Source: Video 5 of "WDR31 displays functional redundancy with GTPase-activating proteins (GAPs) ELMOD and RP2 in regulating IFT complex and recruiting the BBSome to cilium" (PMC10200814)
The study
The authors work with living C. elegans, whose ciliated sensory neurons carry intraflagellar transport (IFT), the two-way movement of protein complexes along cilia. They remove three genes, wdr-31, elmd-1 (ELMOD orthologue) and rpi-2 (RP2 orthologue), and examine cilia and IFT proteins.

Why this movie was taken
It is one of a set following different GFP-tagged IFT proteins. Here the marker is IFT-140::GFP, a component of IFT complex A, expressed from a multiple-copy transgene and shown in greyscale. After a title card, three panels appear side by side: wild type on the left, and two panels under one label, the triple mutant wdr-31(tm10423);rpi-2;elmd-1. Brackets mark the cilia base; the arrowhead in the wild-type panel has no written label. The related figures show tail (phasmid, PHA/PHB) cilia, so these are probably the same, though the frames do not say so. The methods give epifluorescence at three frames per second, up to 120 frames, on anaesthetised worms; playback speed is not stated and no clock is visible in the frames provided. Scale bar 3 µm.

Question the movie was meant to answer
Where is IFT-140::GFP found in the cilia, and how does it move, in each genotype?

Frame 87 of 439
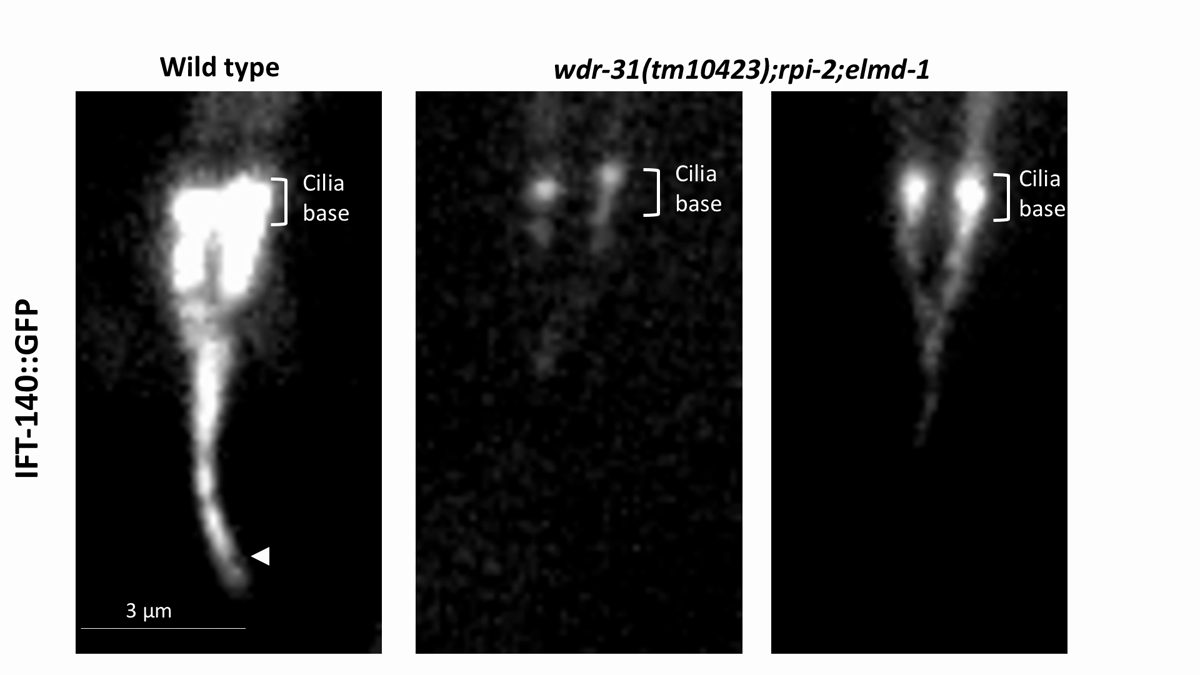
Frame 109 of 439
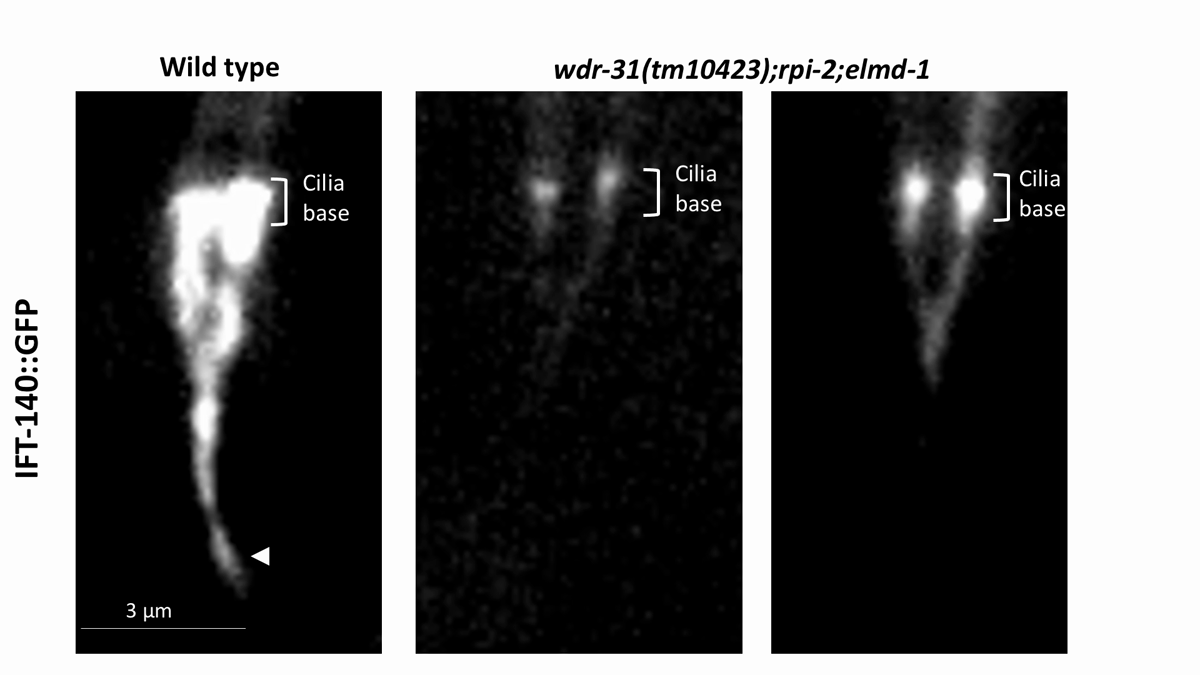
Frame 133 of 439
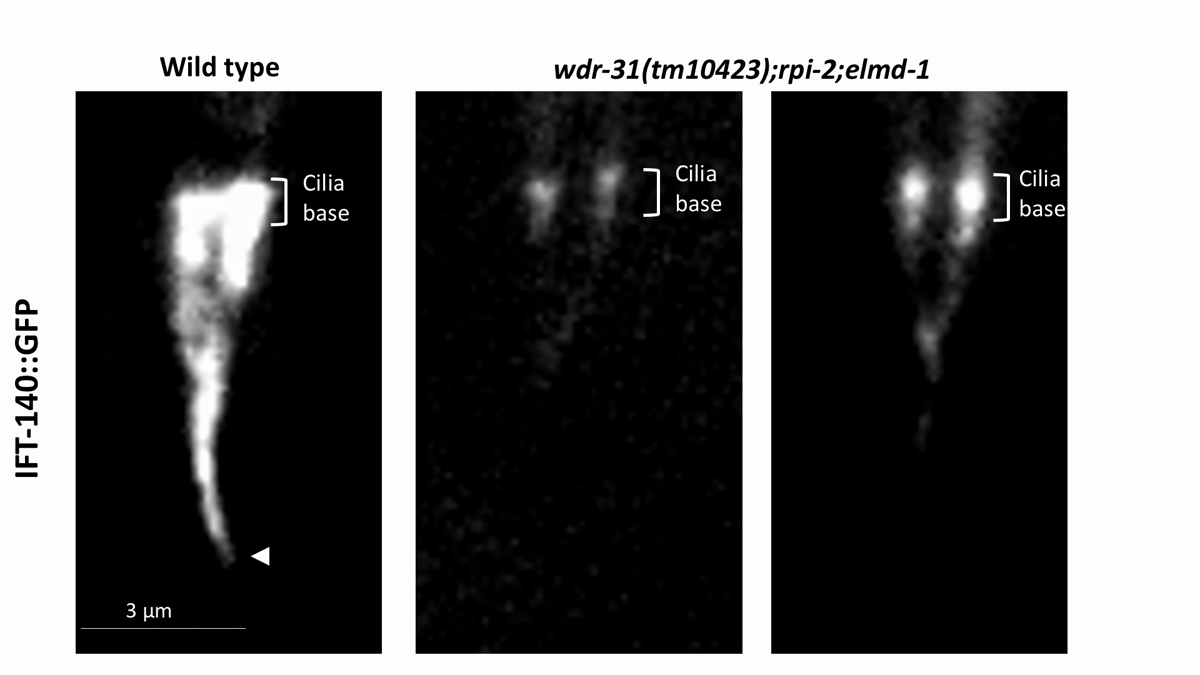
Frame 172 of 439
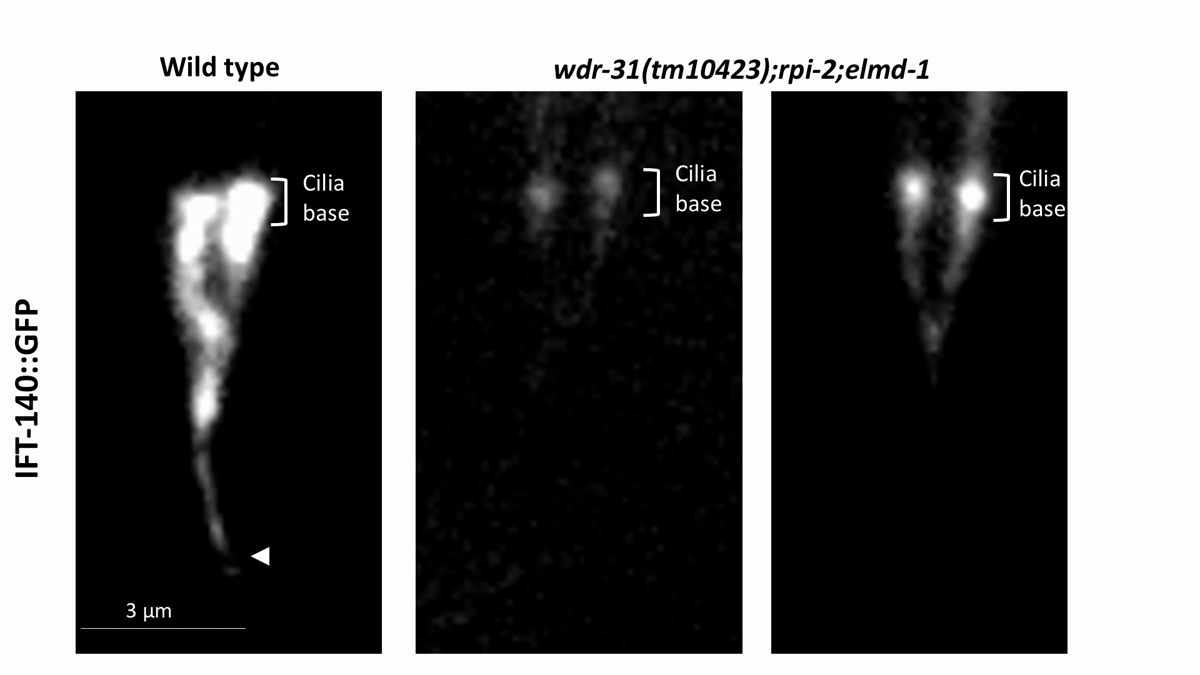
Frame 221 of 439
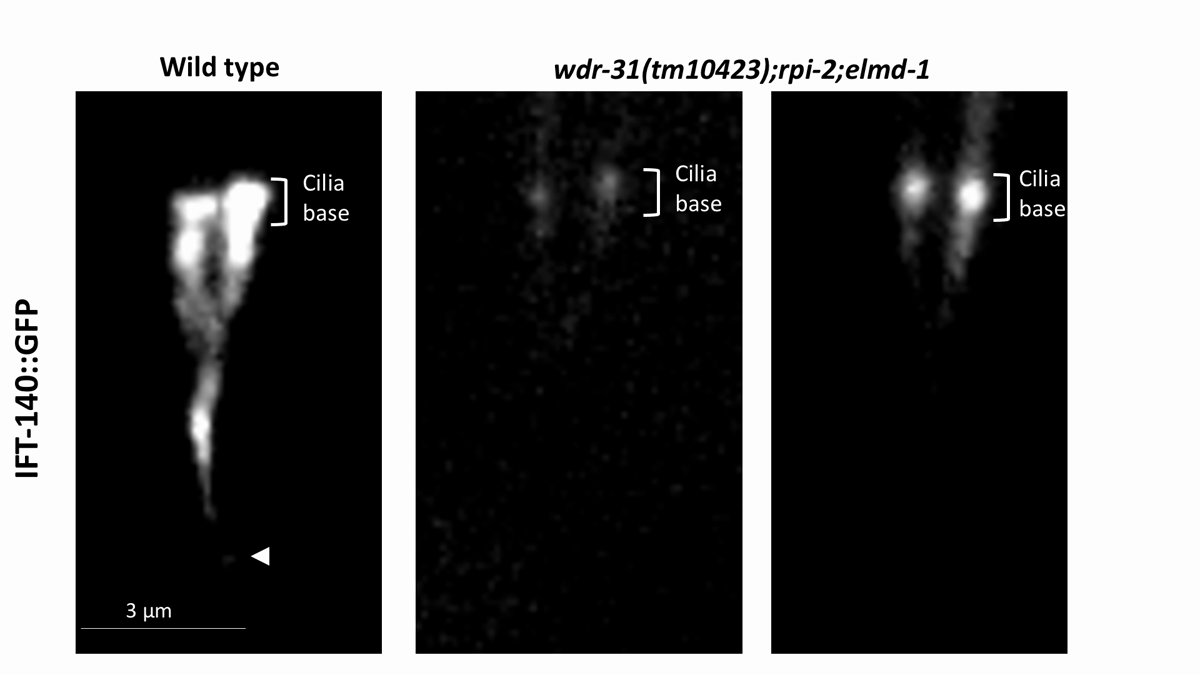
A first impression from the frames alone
Complex A keeps entering the mutant cilium but thins out in mid-shaft and never piles up. Seen: IFT-140 clusters leave the mutant bases repeatedly, yet signal thins near 3-3.5 µm even in the first image, and no lasting build-up forms. In companion movies of this genotype (earlier notes), IFT-B and OSM-3 are parked near 4.3-4.7 µm and again near 7 µm. Established: in worms the BBSome helps hold IFT-A and IFT-B together, and when it fails kinesin-II tends to carry IFT-A while OSM-3 carries IFT-B. Inference: loss of the three genes may uncouple the two complexes, so complex A is confined largely to the kinesin-II zone or returns early while IFT-B stays trapped. The proximal mutant speeds noted earlier are not obviously slow, which argues against a pure kinesin-II explanation. Only one well-lit cilia pair supports this, and the dark display floor exaggerates the fade-out.

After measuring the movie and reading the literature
One transport complex fades partway along mutant cilia
In two filmed pairs of worm tail cilia lacking three genes, a transport component (IFT-A) enters but fades about 3 to 4 µm out, while in other animals of the same genotype its partner complex and fast motor pile up; the source paper already reports this contrast, and shorter mutant cilia could explain part of it.

What cannot be tested comes first. No movie shows IFT-A and IFT-B together, none of these IFT-140 cilia carries an axoneme marker, and only two mutant pairs and one wild-type pair are filmed. Uncoupling of the two complexes is therefore an inference.

What is seen: in the wild type, IFT-140 (part of IFT-A) fills the cilium to about 6.5 µm. In 2 of 2 mutant pairs it thins through 3-3.5 µm and is nearly gone by 4-4.5 µm. In the better-lit pair, 5 of 5 waves passing 2.5 µm are followed at 3 µm and 4 of 5 at 3.5 µm, so entry continues. Over a third of its early images show some signal beyond 4 µm, none beyond 5 µm.

Bleaching and a black display floor exaggerate the loss. In 6 images per genotype matched for proximal brightness, the mutant still holds about a tenth of the wild-type share at 3.5-4 µm, without overlap. Further out, and in a dimmer matched set, ranges overlap or touch.

No stationary peak forms in the better-lit pair; the same test finds peaks for OSM-3, OSM-6 and IFT-74 in 3 of 3 companion movies. It fails on the dim pair, where it also fires on background, so 'never piles up' holds for 1 of 2 pairs. The display floor could hide a weak pile beyond about 4.5 µm.

The paper reports this contrast: dim distal IFT-140 in 63% of 47 cilia, citing this movie, with IFT-B and OSM-3 build-up and poor BBSome entry. The authors told reviewers that IFT-140 does not penetrate the distal segment. Separation of IFT-A and IFT-B in bbs mutants was already stated in print.

Two things weaken the uncoupling reading. First, speeds: kinesin-II-borne IFT-A should be slow, yet the paper plots it faster in the mutant and records distal runs; my rough estimate shows no difference from wild type. Second, length: free-GFP measurements show mutant phasmid cilia with a median near 6.6 rather than 8.6 µm, some near 4 µm, so these two pairs might simply be short. IFT-B and OSM-3 peaks at 6-7.8 µm in other animals argue against that as a general answer. Fewer trains leaving the base may also contribute.

Verdict: an ordinary, published observation, firm for the fade in two pairs, with its cause open.

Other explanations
1) Short or malformed cilia, 0.25. For: Fig 4C free-GFP phasmid length falls from a median near 8.6 to near 6.6 µm, with some mutant cilia near 4 µm (read from the plot), so a fade at 4-4.5 µm could be the tip in these two pairs; XBX-1 also stops early. Against: the median mutant cilium is longer than the fade, and IFT-B/OSM-3 peaks lie at 6-7.8 µm in other animals. 2) Fewer or lighter IFT-A trains from the base, 0.2. For: fewer IFT-140 particles both ways, dim panels. Against: deficit at 3.5-4 µm after brightness matching. 3) Pure kinesin-II confinement, 0.1. For: KAP-1 also stays proximal. Against: speeds above. 4) Clipping, bleaching or focus, 0.05. For: black floor in M2, saturated WT base, bleaching. Against: present in the first images, in less-clipped M1, after simulated clipping and in the paper's confocal image.

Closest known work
Nearest: PMC10200814 (source, opened), same contrast, markers and BBSome explanation; only the axial profile is additional. PMC3112216 (opened): states that in bbs-7/bbs-8 mutants IFT-A is moved by kinesin-II at about 0.5 µm/s and IFT-B by OSM-3 at about 1.2 µm/s; same idea, different genes, and IFT-A slow there. PMC5145144 (opened passages): restates BBSome coupling of IFT-A and IFT-B; concerns RAB-28. PMC13528428 (opened passages): WDR-31 follow-up, no IFT-140 result found in them. Ou 2005 and Wei 2012 known only through citations; not opened.

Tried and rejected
Signal reach over time by threshold: follows bleaching and the black floor. Speeds by lag correlation: rough only. Peak counts for WT and M1: counter misses visible WT tracks and fires on M1 noise, so not used. M1 stationary-peak test: fires in empty background. Later mutant retreat as biology: whole panel dims. Frames after about 390: a loop. A check script ran out of memory. First draft gave the short-cilium rival 0.1; raised after viewing Fig 4.

